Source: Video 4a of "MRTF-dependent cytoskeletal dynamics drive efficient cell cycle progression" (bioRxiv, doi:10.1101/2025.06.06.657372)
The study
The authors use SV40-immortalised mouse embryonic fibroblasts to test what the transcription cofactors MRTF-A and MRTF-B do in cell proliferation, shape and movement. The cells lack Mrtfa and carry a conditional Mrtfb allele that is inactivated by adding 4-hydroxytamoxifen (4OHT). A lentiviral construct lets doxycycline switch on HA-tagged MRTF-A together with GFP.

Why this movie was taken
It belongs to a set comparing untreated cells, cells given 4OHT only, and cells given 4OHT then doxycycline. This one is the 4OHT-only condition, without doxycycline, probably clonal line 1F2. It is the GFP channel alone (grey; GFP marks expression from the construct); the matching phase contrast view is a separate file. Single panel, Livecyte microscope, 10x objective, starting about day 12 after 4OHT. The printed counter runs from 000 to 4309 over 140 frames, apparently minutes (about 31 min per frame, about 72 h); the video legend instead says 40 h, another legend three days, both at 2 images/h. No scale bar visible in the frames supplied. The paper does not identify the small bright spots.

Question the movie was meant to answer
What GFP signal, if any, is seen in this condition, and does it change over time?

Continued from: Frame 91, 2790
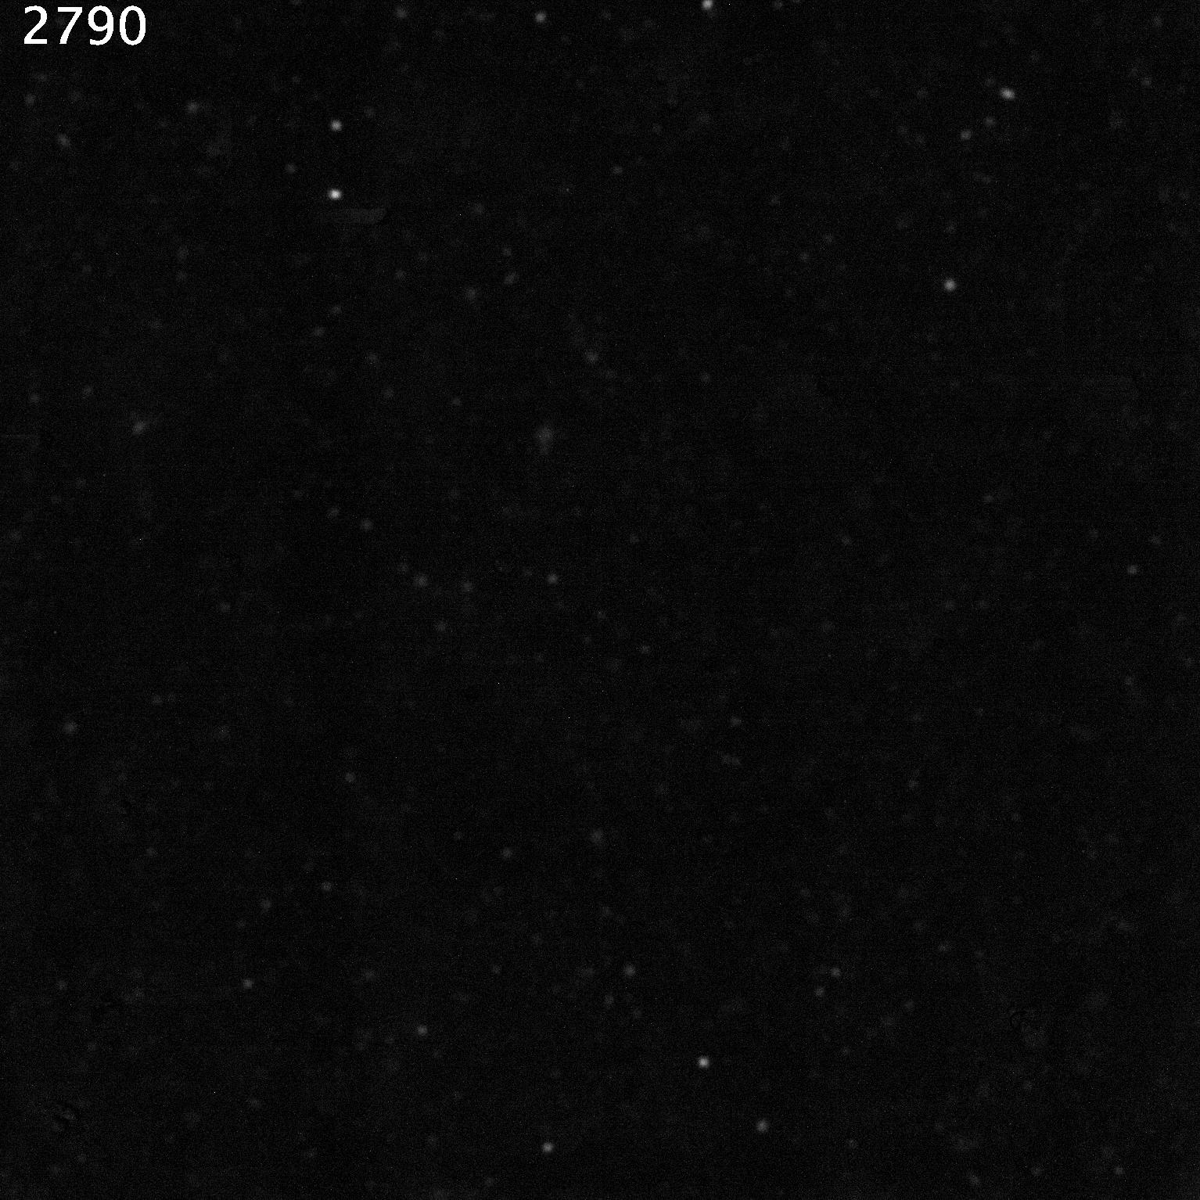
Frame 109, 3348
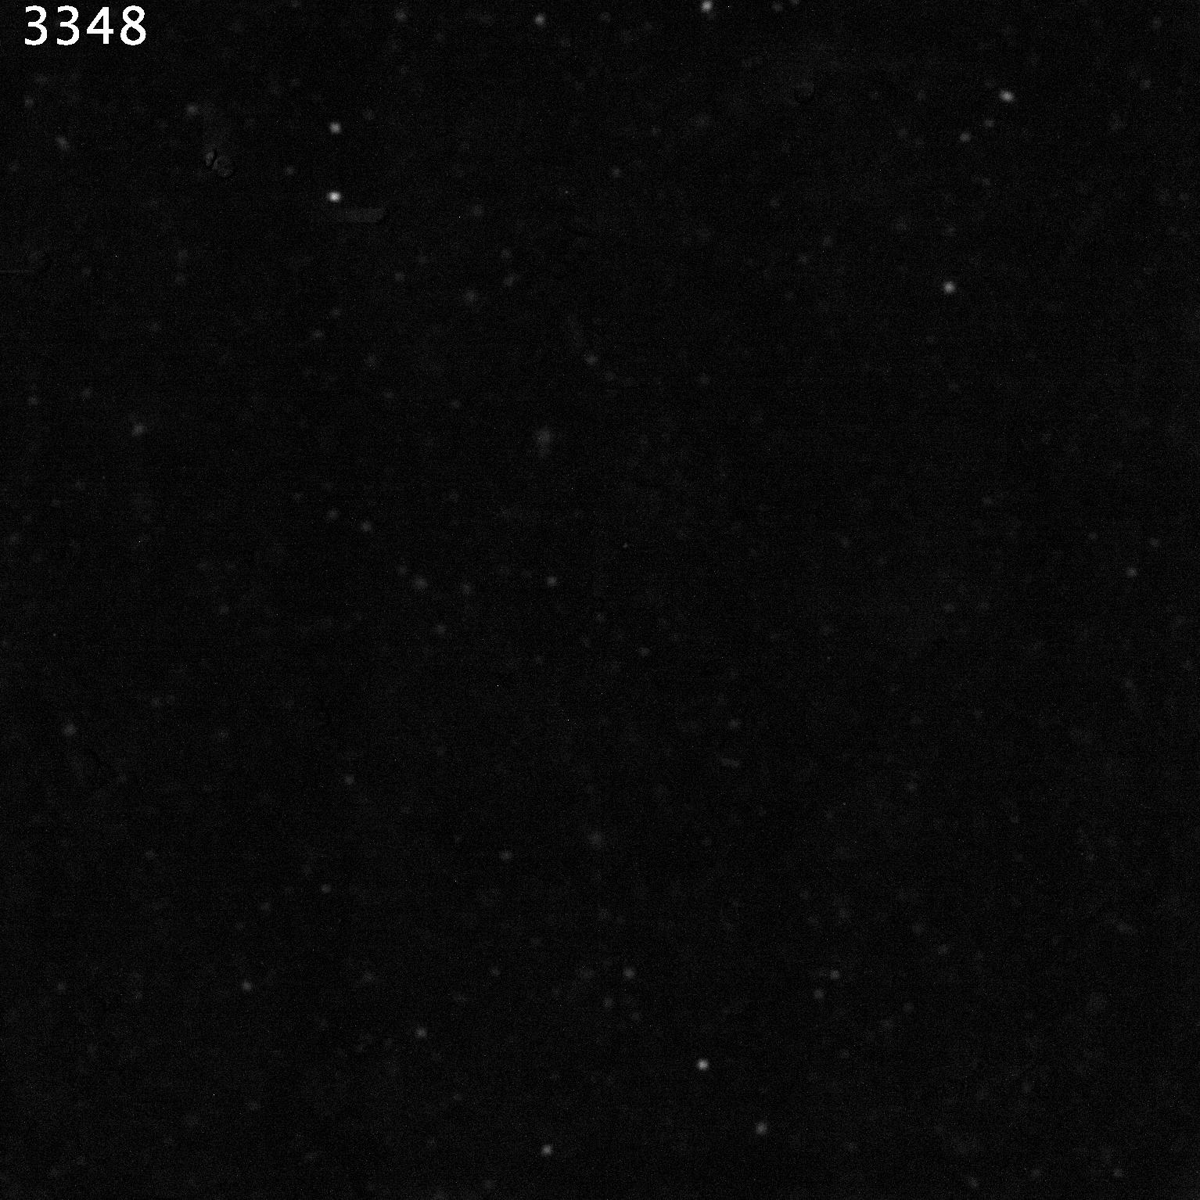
The rescue construct remains off to about 55.8 hours: no fibroblast fills with GFP. A doxycycline-controlled promoter should answer to the drug rather than to actin or SRF, so crowding, ageing medium or altered adhesion over more than two days would not be expected to switch it on. The steady darkness fits that design, although the cells seen in phase now number about 120 and many sit in compact clusters.

Autofluorescence does not visibly build up in the cells either. In other systems, arrested or senescent cells can accumulate lipofuscin, which glows as granules near the nucleus; no such increase appears here, but a weak one could go undetected. The phase view is the better test of cycling, and it shows cells still entering mitosis.

A faint patch near the upper left gives way to a small dark double ring, and phase identifies two neighbouring cells beneath it. One collapses abruptly into a compact body between 3162 and 3193 and has broken into bright granules by 3348, as a dying cell would. The other stays spread until about 3290, then rounds into a smooth sphere, as cells do on entering mitosis. The double ring is therefore a probable death beside a rounding cell, both without GFP. The fixed specks have dimmed by nearly a third since the start, with no cellular cause.

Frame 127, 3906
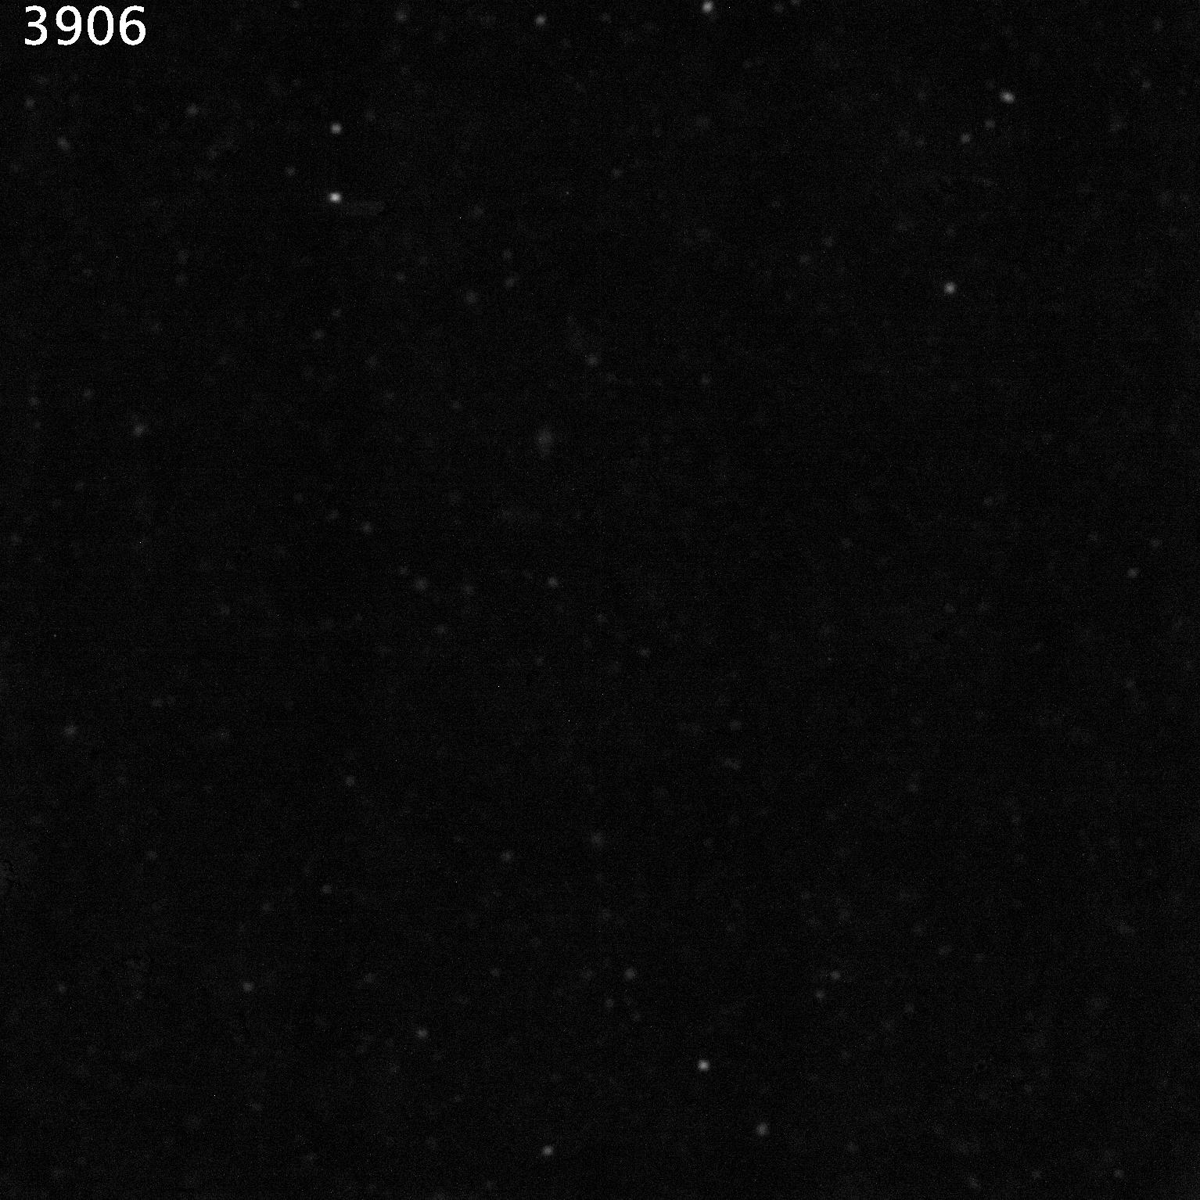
The rescue construct remains off to about 65 hours: no fibroblast fills with GFP. Tetracycline traces in serum can weakly activate doxycycline-responsive promoters in other cultures, so the lasting darkness also argues against an effective contaminating inducer here, given that the construct responds in the doxycycline-treated companion culture.

GFP cannot reveal another kind of escape. Any cell in which 4OHT failed to inactivate Mrtfb would keep MRTF-B and might outgrow its neighbours, yet stay just as dark, because GFP reports the construct rather than the endogenous gene. The population keeps growing in phase, to about 150 cells, and unchanged GFP cannot show whether all of them are MRTF-deficient.

The double ring near the upper left resolves with a division. In phase, the smooth sphere becomes two lobes by 3379 and two spreading daughters by 3410 to 3441, on either side of the bright remnant of their neighbour. One daughter moves off to join adjacent cells; a bright rounded body, which may include the other daughter as well as the remnant, stays behind. Neither division nor probable death leaves GFP. The fixed specks are now about 36% dimmer than at the start, as in the other cultures, so even the background gives no rising signal.

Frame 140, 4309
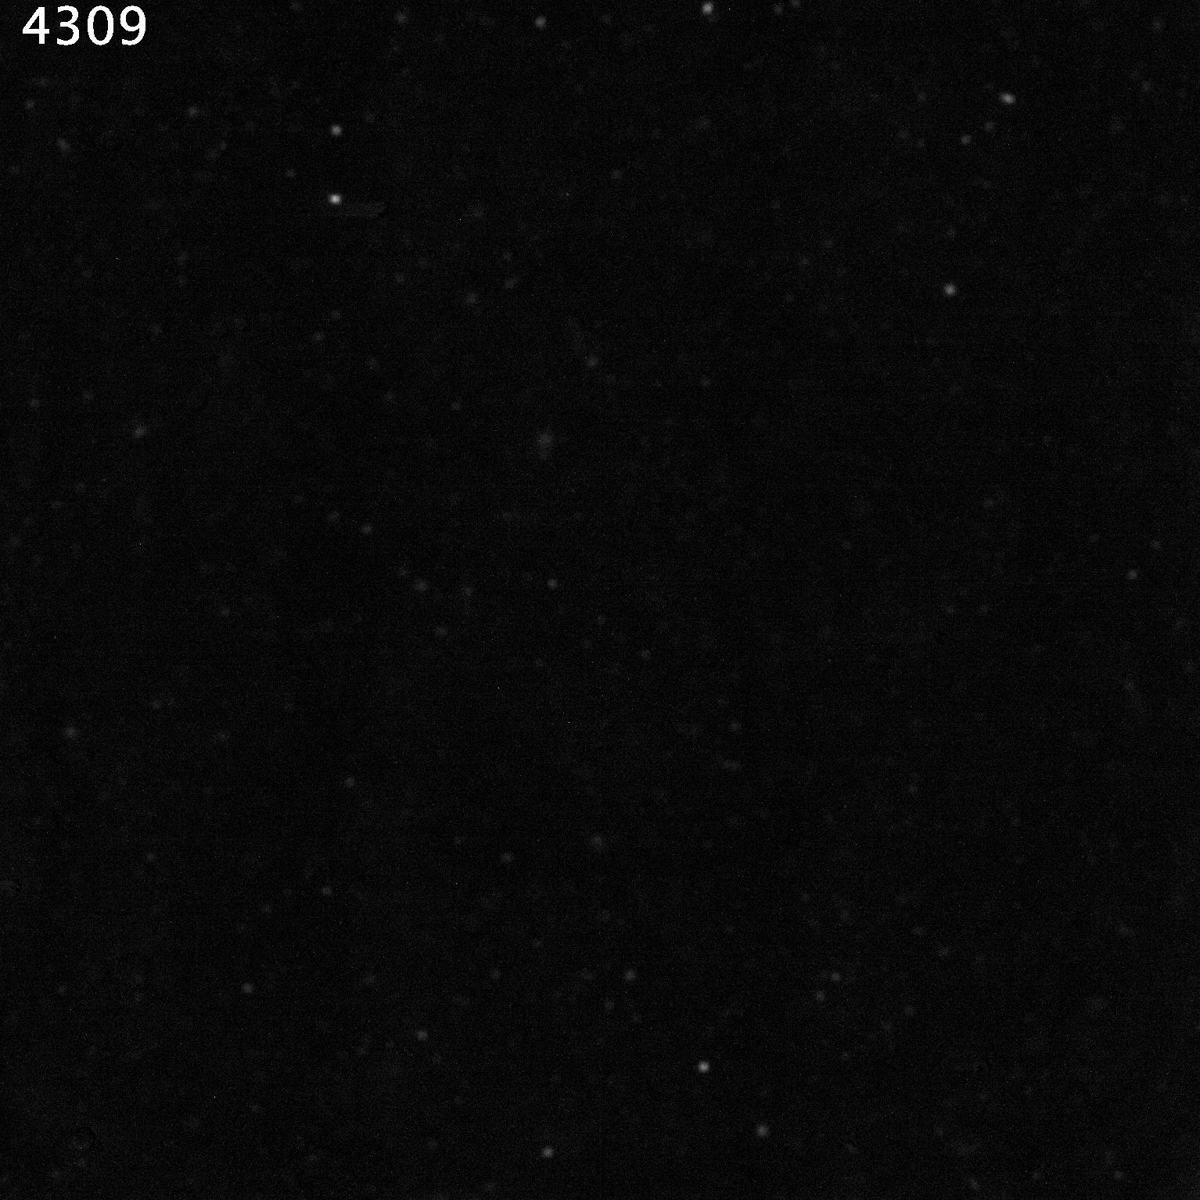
The rescue construct stays off to the end, about 72 hours on the printed clock: no fibroblast fills with GFP. The matching phase view ends with very roughly 175 cells, up from about 40, many in compact islands, so the darkness comes from a growing living population and not from an empty dish. Faint rings still mark rounded unlabelled cells and remnants, and none becomes GFP-positive. The specks end about 38% dimmer than they began. They share one pattern and one rate of dimming with the untreated and doxycycline-treated cultures, which places both in the instrument or display rather than in debris on this dish.

The answer is therefore no detectable cellular GFP and none developing with time, whether the recording lasted 72 or 40 hours. Whatever the cells do in phase, they probably do it without appreciable HA-MRTF-A, making this a useful baseline for rescue. It does not by itself tie any defect to MRTF loss: in other systems, 4OHT-activated Cre can damage DNA and slow proliferation. The doxycycline culture, where GFP rises and cells spread into elongated, branching shapes, supports a link to missing MRTF, although one field per condition is not a measurement of rescue.

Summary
Fibroblasts normally use MRTF-A and MRTF-B to couple actin assembly to SRF-driven genes for the cytoskeleton, adhesion and contractility. These cells lack Mrtfa, and 4OHT should have inactivated Mrtfb by about day 12. Their lentiviral construct can restore HA-MRTF-A, with GFP as its reporter, but only doxycycline should switch it on, and none was added.

The construct shows no detectable activity from clock 000 to 4309, about 72 hours if the counter is in minutes. The matching phase view shows that this is darkness in living cells: very roughly 40 cells at the start become about 175, with visible divisions, movement and probable deaths, and spread cells never rise measurably above their surroundings in GFP. The compact specks are neither cells nor debris. The same constellation appears in the untreated and doxycycline-treated GFP movies, and in all three it fades by nearly 40%, so both pattern and fading come from the imaging system or display. Small dark rings, by contrast, mostly mark real rounded cells or compact remnants that lack GFP.

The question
No cellular GFP is seen in the 4OHT-only condition, and none develops. The doxycycline-treated culture provides the positive control: its fibroblasts become visible within about 9 hours on the clock, most are lit by 1116, and its rounded cells are bright too. Here, neither spread nor rounded cells show comparable signal, so the earlier concern about overlooked bright rounded cells largely disappears. The only sustained trend in the channel is the shared dimming. Very weak leak remains possible. The movie also cannot show that Mrtfb is lost or that HA-MRTF-A protein is absent; protein blots and Mrtfb genotyping would address these. The 40 h in the legend does not fit 140 frames at 2 images/h, which would take about 70 h and agrees with the counter.

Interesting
1. The cells are slowed rather than stopped. In single fields that began with about 40 cells each, the untreated culture became nearly confluent while this one reached about 175 cells in compact islands. Confidence is high that cells divide here and moderate for the size of the difference, because the counts are approximate and include migration. Some dividing cells could have kept Mrtfb. Track lineages in several fields and genotype the survivors.

2. The double ring near the upper left at 3348 is a probable death beside a mitosis. In phase, one cell collapses at 3193 and fragments; its neighbour rounds up and by 3410 to 3441 forms two daughters. Confidence is high for the division and moderate for the death, since no death marker was used. A death dye would settle it.

3. The lasting pale streak beside an upper-left bright speck began when a spread fibroblast collapsed between 372 and 465 into a compact body that never moved again. The nearness to the speck is coincidence, and the streak is most likely a processing artefact around that body. Unprocessed GFP images would show whether any true fluorescence lies beneath it.

